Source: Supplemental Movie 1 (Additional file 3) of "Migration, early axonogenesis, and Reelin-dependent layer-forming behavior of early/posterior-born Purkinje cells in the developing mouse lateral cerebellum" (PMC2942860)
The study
The authors inject an adenovirus into the fourth ventricle of mouse embryos to label neurons born on the injection day, then follow the shape and position of young Purkinje cells in fixed sections and living slices of the lateral cerebellum, in normal and reeler (Reelin-deficient) mice.

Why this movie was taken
It shows one sparsely labelled cell in a living, normal slice. Virus was injected at E10.5 and the slice, close to sagittal, was made at E12.5 and cultured in collagen gel. The grey signal is Lyn-Venus, a membrane-targeted fluorescent protein. The cell was not immunostained, so it is called Purkinje-like. Green arrow: soma; magenta arrow: tip of its process. Printed labels give the anterior and posterior sides and the pial and ventricular surfaces. Epifluorescence, 10x objective; printed timing 5-min intervals for 10.2 h, though the file has only 30 frames, so the step between them is uncertain. No scale bar is visible. Such slices can bend or partly detach from the gel during culture.

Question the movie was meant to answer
How do the soma and the process tip of this cell behave over time relative to the pial and ventricular surfaces?

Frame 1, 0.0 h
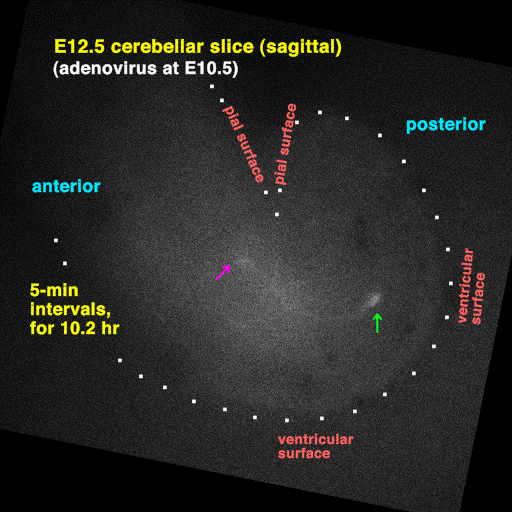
The developing cerebellar wall makes Purkinje cells in its ventricular zone, the progenitor layer lining the fourth ventricle; in mice they are born between E10.5 and E12.5 (PMC7768274). Newborn neurons leave that layer and move outward toward the pia; in general, migrating neurons extend a leading process and then draw the nucleus and soma forward with forces from dynein and actomyosin (PMC7490296). Adenovirus placed in the ventricle at E10.5 reaches progenitors at that surface and marks neurons born around that day, so this Purkinje-like cell is probably about two days past its birth. Membrane-bound Lyn-Venus should outline its soma and thin processes. The slice is normal, so Reelin signalling is intact, and the movie tests whether the soma follows its process tip, stays put, or the process itself is reshaped.

At the start, the soma lies in the posterior part of the slice, inside the tissue but much nearer the posterior ventricular surface than the pial cleft. It is elongated and tapers on the side away from that surface, which suggests a polarized cell. The marked tip lies well anterior of the soma, just deep to the pial cleft. A faint process already joins the two: it leaves the tapered side of the soma almost straight toward anterior, then bends and climbs toward the cleft. It is weak against out-of-focus tissue haze but stands above the background along both stretches, so one long cell is likelier than two separate marks. One frame cannot show whether either end is moving.

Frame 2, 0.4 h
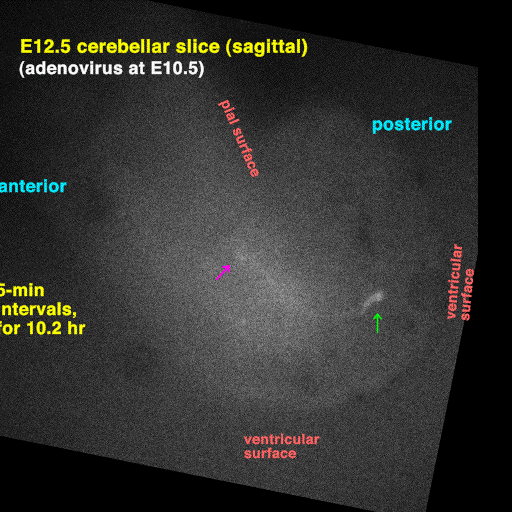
The Purkinje-like cell holds its place over this short interval: neither the soma nor the process tip makes a clear advance toward the pia or back toward the ventricle. The soma keeps its position relative to the surrounding tissue, and the faint signal at the marked tip still lies deep to the pial cleft. The printed labels have shifted with a realigned image, so the ventricular label now sitting closer to the soma does not mean that the cell approached that surface.

The soma looks longer and crisper, with a bent taper extending anteriorly, away from the posterior ventricular surface. This supports the earlier reading of a polarized cell with its process leaving that side. The membrane may be stretching as the soma reshapes at the base of the process, but a small change in focus or tilt would sharpen Lyn-Venus in the same way. Migrating neurons often pause between nuclear advances, so this brief stillness does not yet separate a resting cell from a settled one.

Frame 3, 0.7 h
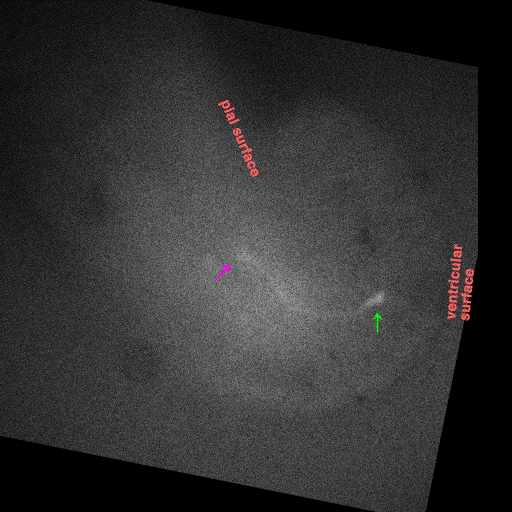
The Purkinje-like cell still holds both ends in place. The soma has not advanced toward the pia or slipped back toward the ventricle, and the signal at the process tip stays deep to the pial cleft.

The process between them is unchanged: a faint Lyn-Venus streak runs back from the tip through the deep tissue and curves into the tapered side of the soma, about as strongly as at the start. Its stretch near the soma is thin but present in each frame so far, so one long process joins the two marked points, and there is no sign of new growth or withdrawal.

The soma now looks more wedge-shaped, broad toward the posterior ventricular surface and narrowing anteriorly. Its bend at 0.4 h was therefore probably minor reshaping or a focus change, not the start of somal movement. The cell remains polarized, but whether it is pausing or settled is still open.

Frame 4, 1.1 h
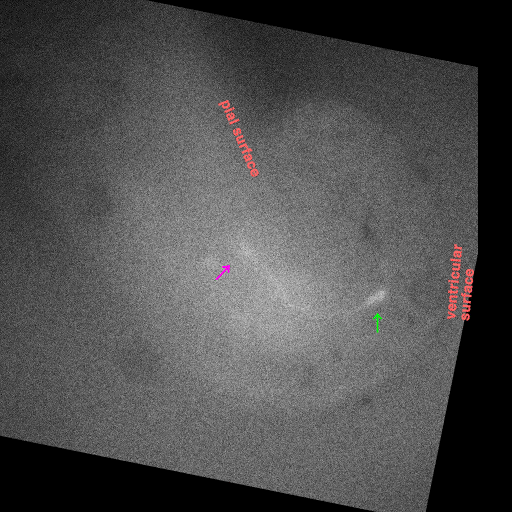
The Purkinje-like cell still keeps its soma on the ventricular side, with a long process that reaches almost to the pial cleft. From the soma's taper, a faint Lyn-Venus line runs anteriorly through the deep tissue, then bends and climbs to the marked tip. The line is no stronger than before; the whole slice carries more diffuse haze in this frame, which adds background without adding to the cell's own signal. The process is therefore stable rather than newly extended. Its far end may lie slightly nearer the cleft, but the shift is too small to call extension.

The bent course means the process does not take the shortest path to the pia. It is probably steered by surrounding fibres or guidance cues; whether it is a leading process or an early axon cannot be told here. The soma has changed from a wedge to a more even rod without advancing, so these shape changes still do not signal nuclear movement.

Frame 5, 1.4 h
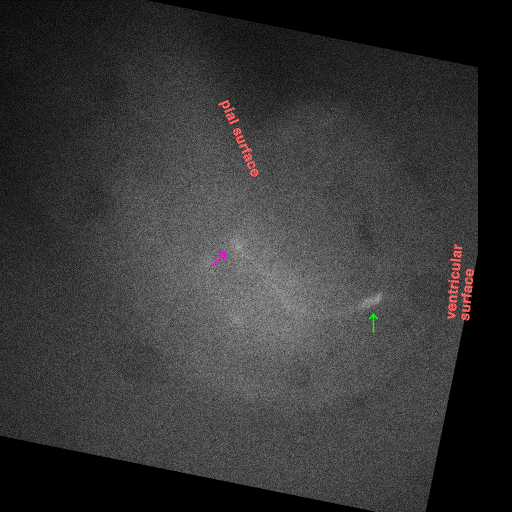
The Purkinje-like cell advances the far end of its process a little while its soma stays put. The tip moves anteriorly and toward the pial cleft by roughly a third of a soma length more than the dark landmarks on either side of the soma. This is the first gain that simple slice drift does not cover, so a growth cone-like ending is probably pushing forward, although uneven bending of the slice remains possible.

A compact Lyn-Venus spot stands out at the tip, but its strength is about what it was at the start; the haze that veiled it at 1.1 h has lifted, so the spot is not a new gathering of membrane.

The soma shifts slightly anteriorly, and the dark landmarks nearby make most of the same move; slice drift, not nuclear movement, is the likely cause. The soma is a little slimmer and slightly kinked, similar to its reversible reshaping earlier, and the shaft remains as traceable as before. The process is thus extending without pulling the soma along yet.

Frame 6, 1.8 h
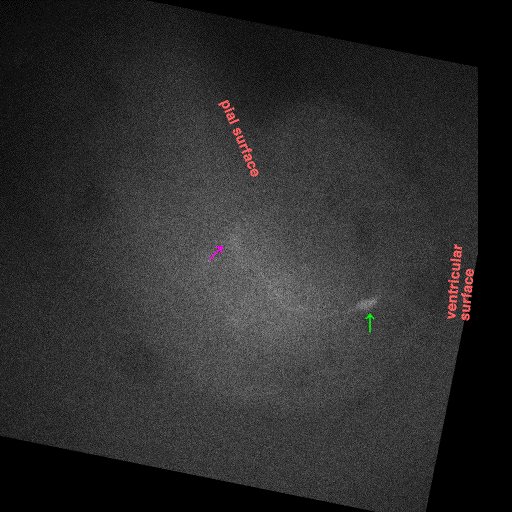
The Purkinje-like cell makes no clear new advance at either end. The process tip shifts slightly anteriorly and toward the pia, but the dark landmark on the pial side of the soma makes almost exactly the same move, so the slice is probably carrying it and the gain seen at 1.4 h is held rather than increased. The soma also shifts anteriorly, only slightly more than nearby tissue, and without moving toward the pia.

The ending is now faint and diffuse, with about half its earlier signal, while the soma's signal is unchanged. Overall brightness therefore does not explain the loss: membrane may have spread out along a flatter growth cone-like ending, or the ending may have left focus. The bent shaft can still be traced from the soma's anterior taper, so the process has not visibly withdrawn.

The soma has become shorter and its kink is gone. Cortical actomyosin could reshape it this way, but tilt could too; without clear displacement relative to the tissue, this is not evidence of nuclear advance.

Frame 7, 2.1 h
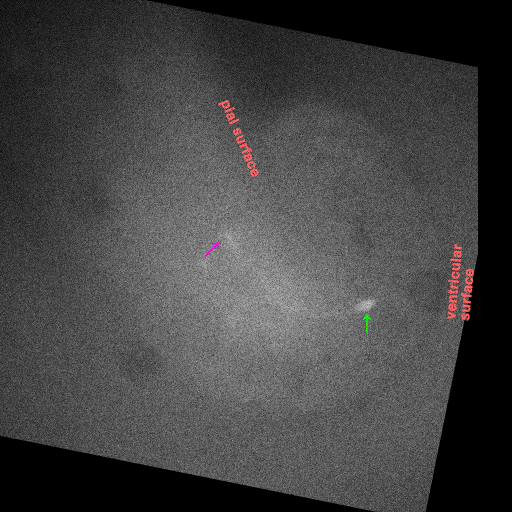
The Purkinje-like cell appears to keep pushing its process tip gently toward the pia while its soma stays behind on the ventricular side. The tip shifts anteriorly and slightly toward the pial cleft, by a quarter to a third of a soma length more than the tissue landmarks. The soma makes a small anterior shift, matched by the dark tissue beside it, but no pial advance. Slice drift therefore accounts for the soma's shift, leaving a slight lengthening between the two ends.

A soft Lyn-Venus patch has reappeared at the tip, less compact than at 1.4 h. A growth cone that spreads and gathers its membrane could come and go like this, probably through local actin turnover, but so could focus; the brighter haze in this frame would hide the patch rather than help it show.

The soma stays short, still tapering toward its process, so the cell keeps its polarity without visible nuclear advance. The shaft is harder to pick out against the brighter tissue, which is not evidence of withdrawal.

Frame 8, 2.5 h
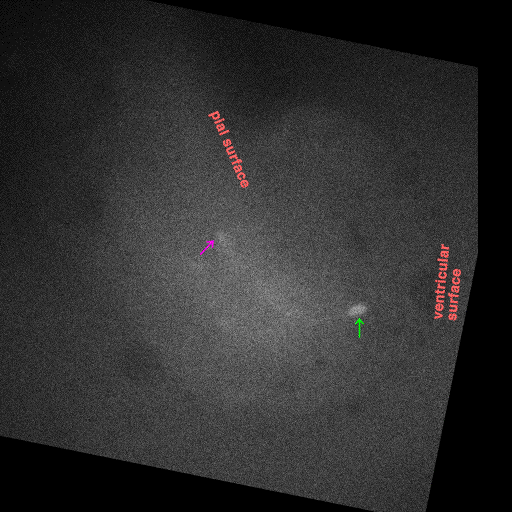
The Purkinje-like cell still keeps its soma on the ventricular side: the soma shifts anteriorly and slightly away from the pial side, and dark tissue patches beside it make most of the same move. Neighbouring tissue is therefore carrying the soma, and the cell's own motors need not be moving the nucleus.

The process tip also shifts anteriorly, yet holds its level beneath the pial cleft while the tissue around it sinks slightly. Within this interval the gain is small and the distance between tip and soma barely changes. Added up since the start, however, the tip has gained about one soma length on the landmark at the pial side of the soma, and the tip-to-soma distance has grown by about a tenth. Slow growth cone advance is the simplest reading, though uneven bending of the slice could contribute.

The soma is now a compact oval with a less obvious anterior taper, probably another modest reshaping or a change in focus. The tip patch is fainter while the soma is not, so the ending has spread or left focus; the shaft is still present, so neither shows withdrawal.

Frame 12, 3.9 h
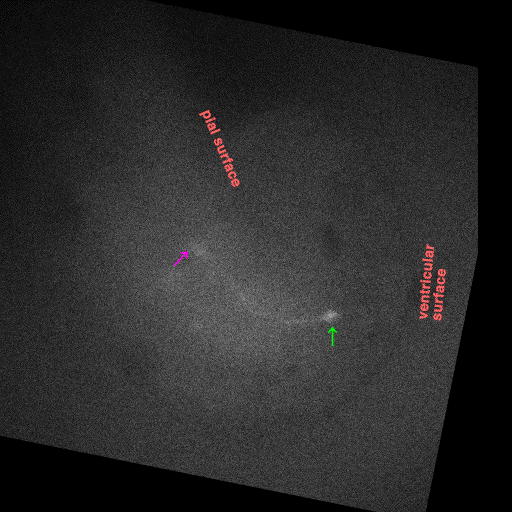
The Purkinje-like cell travels anteriorly almost as a unit, most likely because the slice is carrying it. Its soma and process tip shift by similar amounts, and the dark tissue patches beside the soma make nearly the same move, leaving little displacement to assign to the cell's own motors. The separation between tip and soma barely changes. The tip sinks a little relative to the pial side of the slice, but not relative to the ventricular side, so the slice is probably bending here; most of the tip's earlier gain is kept.

The cell's process is now clearest at its base, where a thin Lyn-Venus line leaves the anterior side of the soma and curves toward the tip. Its strength there rises to nearly twice that at 2.5 h, and around 3.5 h the whole bent shaft can be followed from soma to tip. This firmly supports one polarized cell with a long process. Membrane entering the process base, or its gradual entry into focus, is likelier than new growth, because the same course was already faintly present. The soma has drawn into a small, compact body without clearly advancing through its surrounding tissue.

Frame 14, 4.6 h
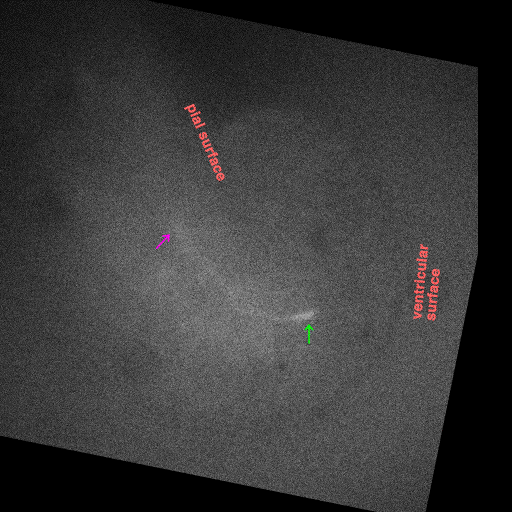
The Purkinje-like cell is probably moving its soma forward, the first somal shift that slice drift clearly does not explain. The soma travels anteriorly along the line of its process two to three times as far as the dark tissue patches on either side of it, and the excess builds over the interval. Its trailing edge moves about twice as far as the patches too, so this is more than elongation.

The soma also draws out from a compact body into a slim rod, about a third longer or more and no wider, that tapers into the process base. A nucleus being drawn into a leading process would look like this, probably through microtubule pulling and actomyosin contraction, though neither is visible here. Uneven slice bending or tilt remains possible.

The tip moves forward as well: it regains its ground toward the pial cleft and appears to pass it, gaining about a soma length on the same tissue patches. Its signal is now a faint streak, so that distance is uncertain, but tip and soma remain about equally far apart. The process therefore seems to lengthen at its far end as the soma advances along it.

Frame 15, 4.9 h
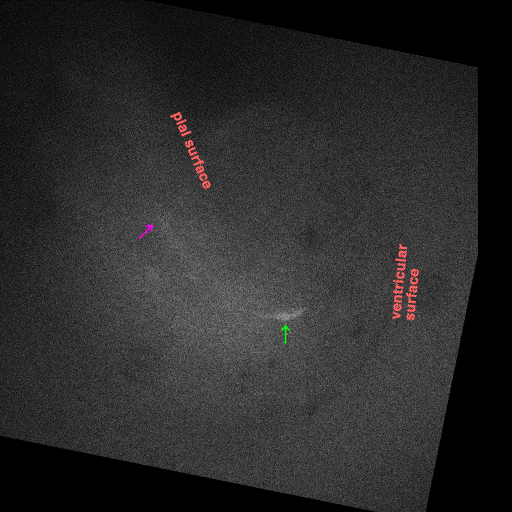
The Purkinje-like cell appears to be moving its cell body forward inside its own outline, which strengthens the case for nuclear translocation raised at 4.6 h. The thickest, brightest part of the soma shifts anteriorly about twice as far as the dark tissue patches flanking it. The cell's trailing end moves only about as far as those patches, so the swelling that lay near the rear now sits mid-length, with a thin taper on each side. Bulk slice drift would not redistribute the cell this way. A nucleus squeezing into the process base, leaving a short trailing process, probably would. Tilt or focus could still shift where the membrane looks thickest.

The process tip also moves anteriorly and closer to the pial cleft, with a faint patch of Lyn-Venus at its end. Its distance from the soma hardly changes, so the process is not visibly shortening as the soma advances. Modest tip extension could balance the somal advance, but uneven slice bending could also contribute.

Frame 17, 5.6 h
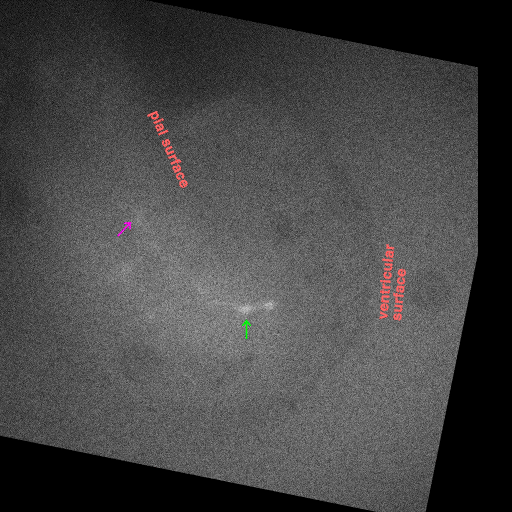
The Purkinje-like cell continues to shift its cell body forward and now leaves part of itself behind, the strongest sign yet of somal translocation. The soma's leading bright swelling moves anteriorly about one and a half times as far as the nearby dark tissue patches, in both steps of the interval. The trailing end moves little more than the tissue. The single swelling with tapered ends has become two Lyn-Venus swellings joined by a dim stretch; the split is already plain at 5.3 h and the two are about half as far apart again by 5.6 h.

With only membrane labelled, the nucleus cannot be placed. It may ride in the front swelling, with the rear one a remnant not yet pulled in. Equally, in other migrating neurons a swelling of the proximal leading process receives the centrosome before the soma follows (PMC7490296), so the nucleus could still sit in the rear swelling. Focus, early beading of a stressed cell or a second labelled cell remain possible.

The process tip moves roughly with the tissue and gains no clear ground toward the pia. The soma-to-tip distance shortens by several percent, so the balancing tip extension suggested at 4.9 h is not sustained here.

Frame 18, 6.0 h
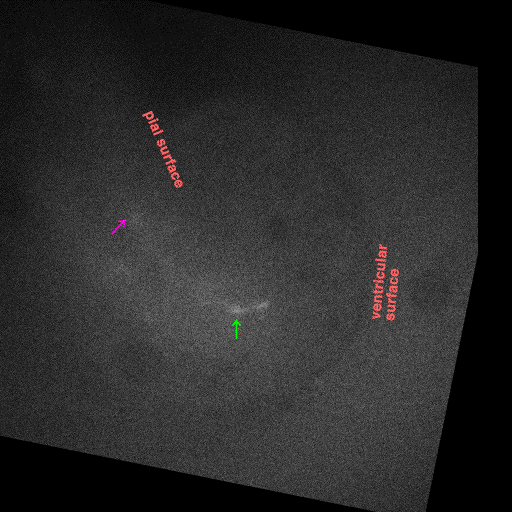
The Purkinje-like cell keeps edging the front of its cell body forward while its rear lags, continuing the translocation proposed at 5.6 h. The front swelling moves anteriorly roughly one and a half times as far as the rear swelling, which shifts only about as much as the surrounding tissue. The two are therefore at their widest separation so far, although the difference over this single interval is small.

A thin Lyn-Venus bridge still crosses the dim stretch between them, at about a third of the swellings' strength as before, and the rear swelling has drawn out into a slim streak. This lasting continuity makes a second labelled cell or a broken, beaded cell less likely. It fits a cell body stretched between an advancing front and a rear still held in place, with actomyosin probably yet to pull the rear in. Whether the unseen nucleus lies in the front or the rear swelling stays open.

The process tip moves largely with the tissue, makes no convincing gain toward the pia and stays about as far from the soma, so further shortening is not evident.

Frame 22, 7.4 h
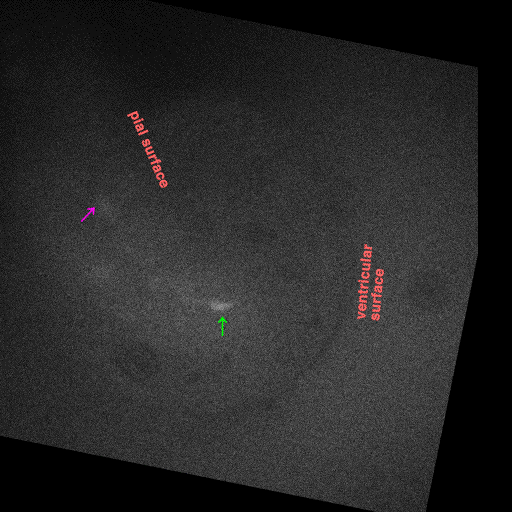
The Purkinje-like cell now brings its rear forward and becomes one compact cell body again, the likely completion of a translocation step. The two Lyn-Venus swellings are still distinct at 6.3 h, close to about half that separation by 6.7 h and merge by about 7.0 h. The front moves anteriorly only about as much as nearby tissue, while the trailing end covers roughly twice that distance. Drift cannot close the gap, and its stepwise closure argues against the rear merely leaving focus. Rear actomyosin contraction is the probable driver. A faint trailing streak remains behind the soma.

This order, front swelling first and rear catching up afterwards, fits the two-part step known from other migrating neurons, in which the proximal leading process swells and the soma then moves up to it (PMC7490296). It makes a nucleus that jumped with the rear swelling at least as likely as one that led.

The process tip moves farther anteriorly than the soma and toward the pial side, gaining most of a soma length on the tissue landmarks. This suggests extension during the same period, though uneven slice bending could contribute and the tip remains faint.

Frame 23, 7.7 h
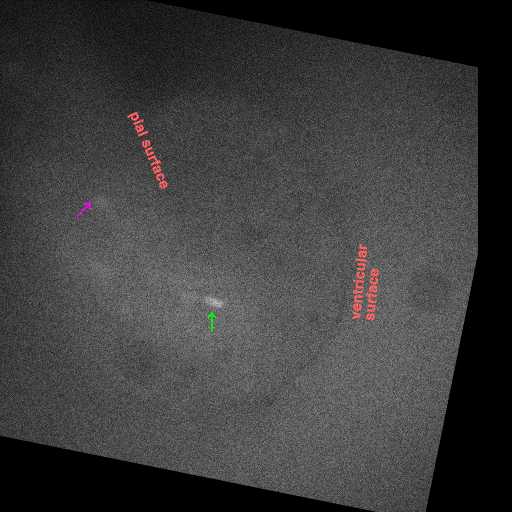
The Purkinje-like cell goes on gathering its rear into the cell body, consolidating the translocation step that seemed to finish by 7.4 h. The soma's trailing end moves anteriorly by over a third of a cell length, somewhat farther than its front edge, so the body shortens by about a seventh and the faint streak behind it weakens. Drift alone would move both ends together. Cortical actomyosin contracting at the rear is the probable cause. The soma looks more prominent in a brighter frame, but its signal above the surrounding haze is essentially unchanged, so there is no sign of membrane packing.

The soma's long axis now tilts, its front turned slightly toward the pial side, roughly in line with the start of its process. Its centre shifts a little anteriorly and pially, but the tissue does not move uniformly, so this is not clear evidence of a further nuclear advance.

The tip moves by a similar small amount, with a faint patch still at its end. Tip and soma stay about equally far apart, so the extension suggested at 7.4 h has not visibly continued.

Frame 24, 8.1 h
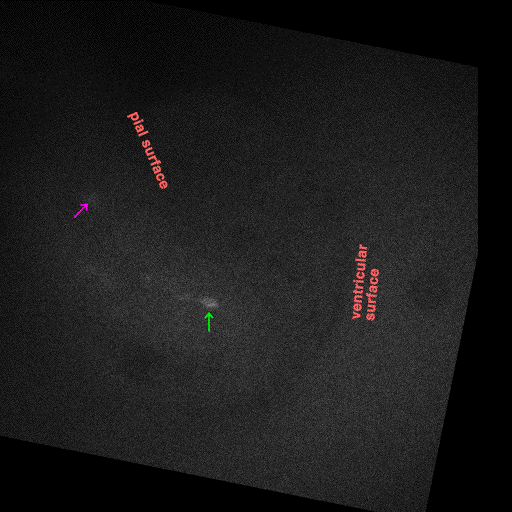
The Purkinje-like cell seems to pause its soma after the translocation step, holding its rear gathered in rather than starting another clear advance. The soma shifts slightly anteriorly, and nearby dark tissue makes a comparable small move, so slice drift can explain most of this. The process tip may still be advancing: its patch moves anteriorly farther than both soma and tissue, by up to half a soma length, and the separation grows by about a twentieth. Its blurred edge leaves this uncertain, and it makes no clear gain toward the pia.

The soma remains short and slightly blunter, and no long trailing streak reappears, which fits a rear that actomyosin has already retracted. The frame is much darker because the diffuse haze has fallen, and that should make a remnant easier to see, not harder. The soma's own signal falls by only about a fifth, which focus could cause.

A faint, broken Lyn-Venus line still leaves the soma's anterior side, with a small spot farther along. This supports a retained process; the spot could be a varicosity or a short stretch in focus, and is not evidence of growth.

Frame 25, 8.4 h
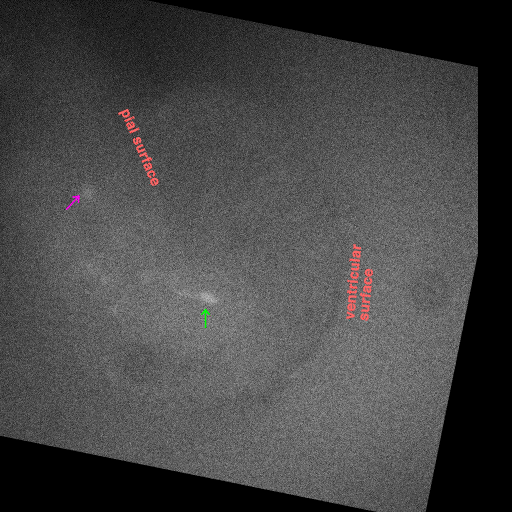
The Purkinje-like cell remains in its pause, with the rear still gathered in after the translocation step. The soma is a compact body with a thin Lyn-Venus process leaving its anterior side, and the tissue just behind it is now at background level, whereas a faint streak was still measurable there at 7.4 h. That supports real retraction, probably by rear actomyosin. The soma shifts slightly toward the pial side and anteriorly, but nearby dark tissue makes a similar small move, so no new nuclear advance is evident.

The process tip shows a soft, diffuse patch and moves slightly farther than the soma, lengthening their separation by only a percent or two. Slight growth cone advance would fit, but so would slice bending or the uncertain edge of a blurred ending. The small spot along the shaft at 8.1 h is now only a diffuse smudge; the stronger haze in this frame lowers its contrast, so its fading does not rule out a stable varicosity.

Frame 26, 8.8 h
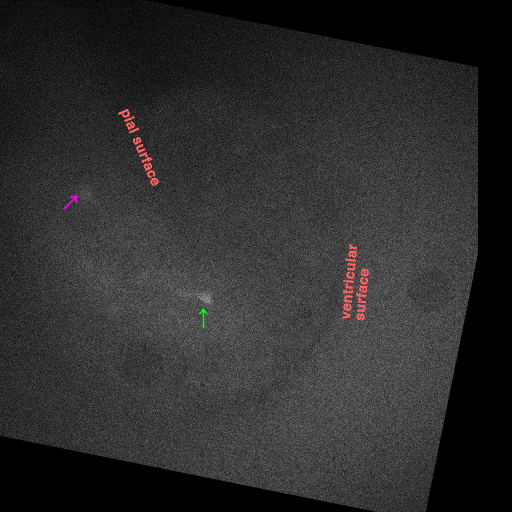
The Purkinje-like cell extends its pause, with no new step by the soma and no convincing growth of the process. Soma and tip both shift very slightly anteriorly by about the same amount, so their separation is unchanged and neither gains on the pia. Blurred dark tissue near the ventricular surface drifts a similar small distance, which makes passive carriage by the slice the simplest explanation. The slight lengthening seen at 8.4 h has therefore not continued.

The soma looks a little shorter and blunter, with no trailing streak: the tissue behind it stays at background level, as at 8.4 h. Continued cortical tension holding the rear in would fit, though a small tilt could also shorten its outline. A faint Lyn-Venus line still leaves its anterior side and the tip keeps a patch, so the cell remains polarized. Whether it is resting between steps or settling here is still open.

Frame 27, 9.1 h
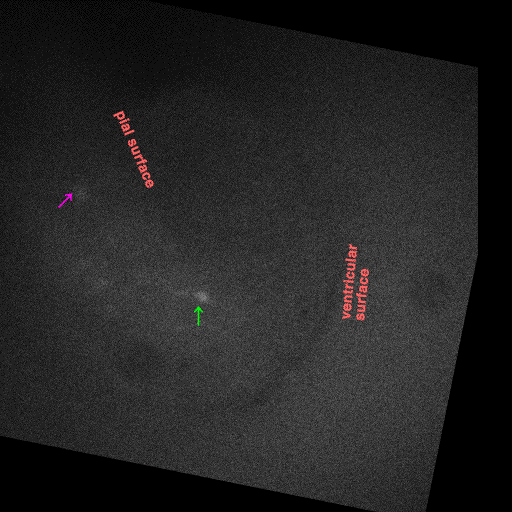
The Purkinje-like cell stays in its pause: the soma takes no clear new step and the process makes no convincing gain on the pia. Soma and tip shift anteriorly by similar small amounts, leaving their separation essentially unchanged. The blurred dark tissue on the ventricular side of the soma makes a comparable move, so carriage by the slice remains the simplest explanation.

The soma keeps nearly the same compact, slightly tilted oval, and no trailing streak has returned, so the rear is still held in. A short, faint Lyn-Venus line leaves its anterior side, and the patch at the tip persists, so the cell keeps its polarity.

A small spot stands out farther anteriorly, but it lies deeper than the course of the process, among a few other faint spots in the tissue on the ventricular side of the tip. It is well anterior of the spot seen near the shaft at 8.1 h, even after allowing for drift. It is therefore probably a separate labelled structure or debris, and says nothing about a varicosity on this process.

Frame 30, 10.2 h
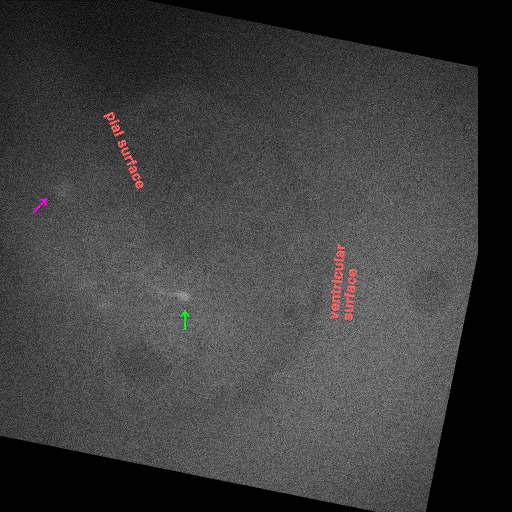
The Purkinje-like cell ends the movie still polarized, and both ends travel anteriorly together. Soma and process tip shift by nearly equal amounts across the interval, leaving their separation unchanged, and neither makes a clear gain on the pia. A small dark landmark near the ventricular surface makes about two-thirds of the soma's move, so slice carriage explains most of it. The remainder, about a third of a soma length, hints at a slight further somal advance. The broad round dark patches that barely move do not argue otherwise: they have kept almost the same place in the field while the tissue slid past, so they are optical shadows rather than tissue.

The soma changes from a compact oval at 9.1 h to one tapering into its process. The taper is visible by 9.5 h and a fine Lyn-Venus line extends from it by 9.8 h, bending toward the pial side a short way ahead of the soma. Renewed tension at the process base could prepare another step, though tilt would fit. No trailing streak returns, so the rear stays gathered in, and whether the cell would step again remains unknown.

